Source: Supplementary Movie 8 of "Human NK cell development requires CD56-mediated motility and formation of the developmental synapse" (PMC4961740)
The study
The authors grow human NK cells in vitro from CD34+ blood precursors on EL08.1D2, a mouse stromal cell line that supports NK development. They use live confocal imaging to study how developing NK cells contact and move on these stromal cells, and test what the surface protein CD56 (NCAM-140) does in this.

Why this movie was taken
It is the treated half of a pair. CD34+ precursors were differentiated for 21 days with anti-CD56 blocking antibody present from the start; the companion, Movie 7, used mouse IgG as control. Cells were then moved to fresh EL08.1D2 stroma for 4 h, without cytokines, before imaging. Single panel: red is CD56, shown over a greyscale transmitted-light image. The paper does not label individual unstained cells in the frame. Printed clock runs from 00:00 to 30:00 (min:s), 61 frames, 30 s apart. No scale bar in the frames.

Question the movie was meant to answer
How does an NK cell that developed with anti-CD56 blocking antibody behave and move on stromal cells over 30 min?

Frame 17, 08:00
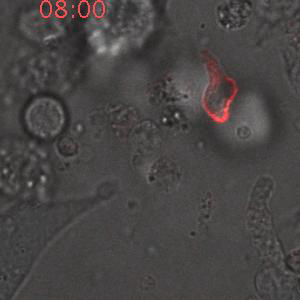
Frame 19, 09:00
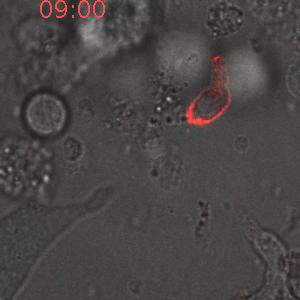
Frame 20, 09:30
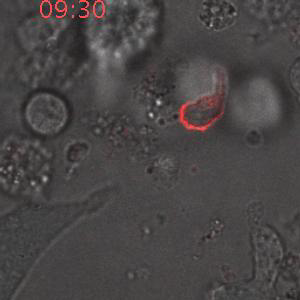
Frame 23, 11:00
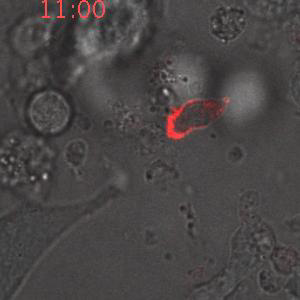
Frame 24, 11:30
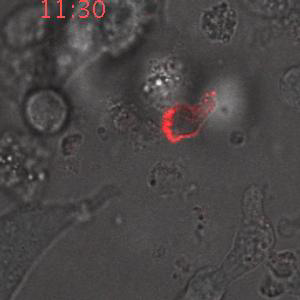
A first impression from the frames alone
CD56 stays at the leading edge through repeated turns instead of collecting at the rear. Seen: CD56 is usually brightest along the edge opposite the tail and follows each new lobe or corner (08:30, 12:30, 18:00, 21:00, 23:30). The rear is mostly dimmer and speckled. Established: in crawling lymphocytes, many adhesion molecules and antibody-crosslinked antigens are swept back to the uropod. Inference: if the label is antibody-bound surface CD56, its persistence at the front suggests it escapes rearward flow, is recycled forward, or is trapped in protrusions. Ruffled, doubled or obliquely viewed membrane could give the same picture. This cell developed under blockade, so CD56 cut off from its ligand might also be distributed abnormally.

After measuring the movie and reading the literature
CD56 marks the front of one crawling cell
In the one crawling, culture-grown human natural killer cell filmed, the surface protein CD56 looks about twice as bright along the front edge as along the sides for 30 minutes and through turns, although the authors describe CD56 gathering at the rear of such cells; their own figure also suggests this cell came from the untreated control and not the blocked culture.

Crawling lymphocytes have a broad front and a narrow tail, the uropod. Many adhesion proteins gather at the tail; others, such as LFA-1 and chemokine receptors, favour the front (review). For CD56 the published position is the rear: the source paper finds it at the uropod-like tether of arrested cells, and a later paper states that CD56 is localized to the uropod of migrating human NK cells.

The single cell in Movie 8 does the opposite. In all 49 frames where a tail could be separated (12 others could not be scored), the brightest CD56 edge faced away from the tail. The front line was about twice as bright as the sides and nearly three times the brightest part of the tail, yet barely wider than the sides. The bright pole turned with the cell (circular correlation with the tail axis 0.93) and pointed along travel while the cell crawled. During the final stall, motion gives no test. Front-to-side ratio stayed level; front-to-tail fell slightly. The observation is real. One frame, 17:00, shows a small uniform ring, and polarity is back 30 s later; a change in shape or height of section would explain it.

Whether there is more CD56 per area of membrane is untested. Ruffled membrane remains a serious rival without a membrane dye and z-stacks. Flow, recycling and trapping cannot be told apart.

The pattern did not repeat where it could be checked. In Movie 4, blood CD56bright cells carry CD56 at one pole, the narrower end in 20 of 28 whole elongated masks, and a cell crossing the field has it at the rear by direction of travel in 4 of 5 frames. The stationary Movie 7 cell has a similar smooth cap, but there it faces a touching neighbour, so contact may explain it. Blood and culture-grown cells thus seem to differ, but each rests on one or two cells.

The first reader's idea that blockade disturbed CD56 meets a labelling conflict. Figure 7a shows this very field and final position under mIgG, and the Movie 7 cell under anti-CD56. The graph agrees: a path of roughly 50 micrometres fits the control points and exceeds every blocked one. The movies are thus probably swapped, and this is most likely a control cell.

Front enrichment of a receptor is a familiar kind of finding. What is left as new is CD56 at the front of one crawling NK cell, against the published uropod position. The decisive test is the CD56-to-membrane-dye ratio in three dimensions, with Fab label, in many in vitro derived and blood CD56bright cells, crawling and tethered.

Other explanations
1. Folded, ruffled or obliquely cut membrane at the front with uniform CD56 density: about 30%. For: ruffling front, no membrane marker, polarity lost in one round frame. Against: width almost equal front and side; smooth fronts (frame 38) look bright too. Not excluded. 2. Contact or ligand trapping: about 10% as sole cause; likely in Movie 7, possible in the stall. Against: front/tail is the same in frames 17-41 (2.68, n=21) and in the stall against cells (2.63, n=17); but stroma may lie under the cell throughout. 3. Blockade-induced mislocalisation: <5%; the figure assigns this cell to control. 4. Antibody capping: would be expected to build up and go rearward; front/side does not change, though front/tail falls about 14%, a weak hint in its favour as a minor process. 5. Bleaching, drift or display artefact: mean edge signal is steady (82.7, 86.9, 85.7 by thirds), and a fixed illumination gradient cannot follow the turns.

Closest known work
Nearest opened: PMC7358009 (passages) states that CD56 is localized to the uropod of migrating human NK cells, with a pool redistributing to the lytic synapse; fixed NK92 and ex vivo cells; opposite pole to this cell. PMC4961740 (source, passages and figures opened): CD56 at the synapse/uropod of arrested CD56bright cells; same label and stroma, opposite pole. PMC2276041 (review, passages): LFA-1, CD45RO and chemokine receptors go to the T-cell front, CD43, CD44 and ICAMs to the uropod; so a front-enriched surface receptor is a known kind, CD56 not mentioned in the passages read. Not opened, abstract openings only: PMC5522490 (CD56 re-organised at contact with Aspergillus), PMC4401701 (NCAM-140 promotes migration). What is left as new: CD56 at the front of 1 crawling in vitro derived NK cell. My searches found no report of this, but they covered only PMC titles and abstracts.

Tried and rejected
First segmentation used the farthest pixel as tail and failed on C-shaped masks; replaced by body opening plus largest remnant. Phase-correlation drift (-33, +48 px) was wrong, pulled by moving objects; the round cell moved about -16, +11 px, so a check replaces drift and path values of checks. A circular-shift null for velocity was weak because travel is persistent (observed medians lay within the null range), so velocity alignment adds little beyond the tail test. Movie 4 red-spot centroids mixed in other bright pixels and are not used; replaced by a check. Searches for later in vitro NK migration work found none.

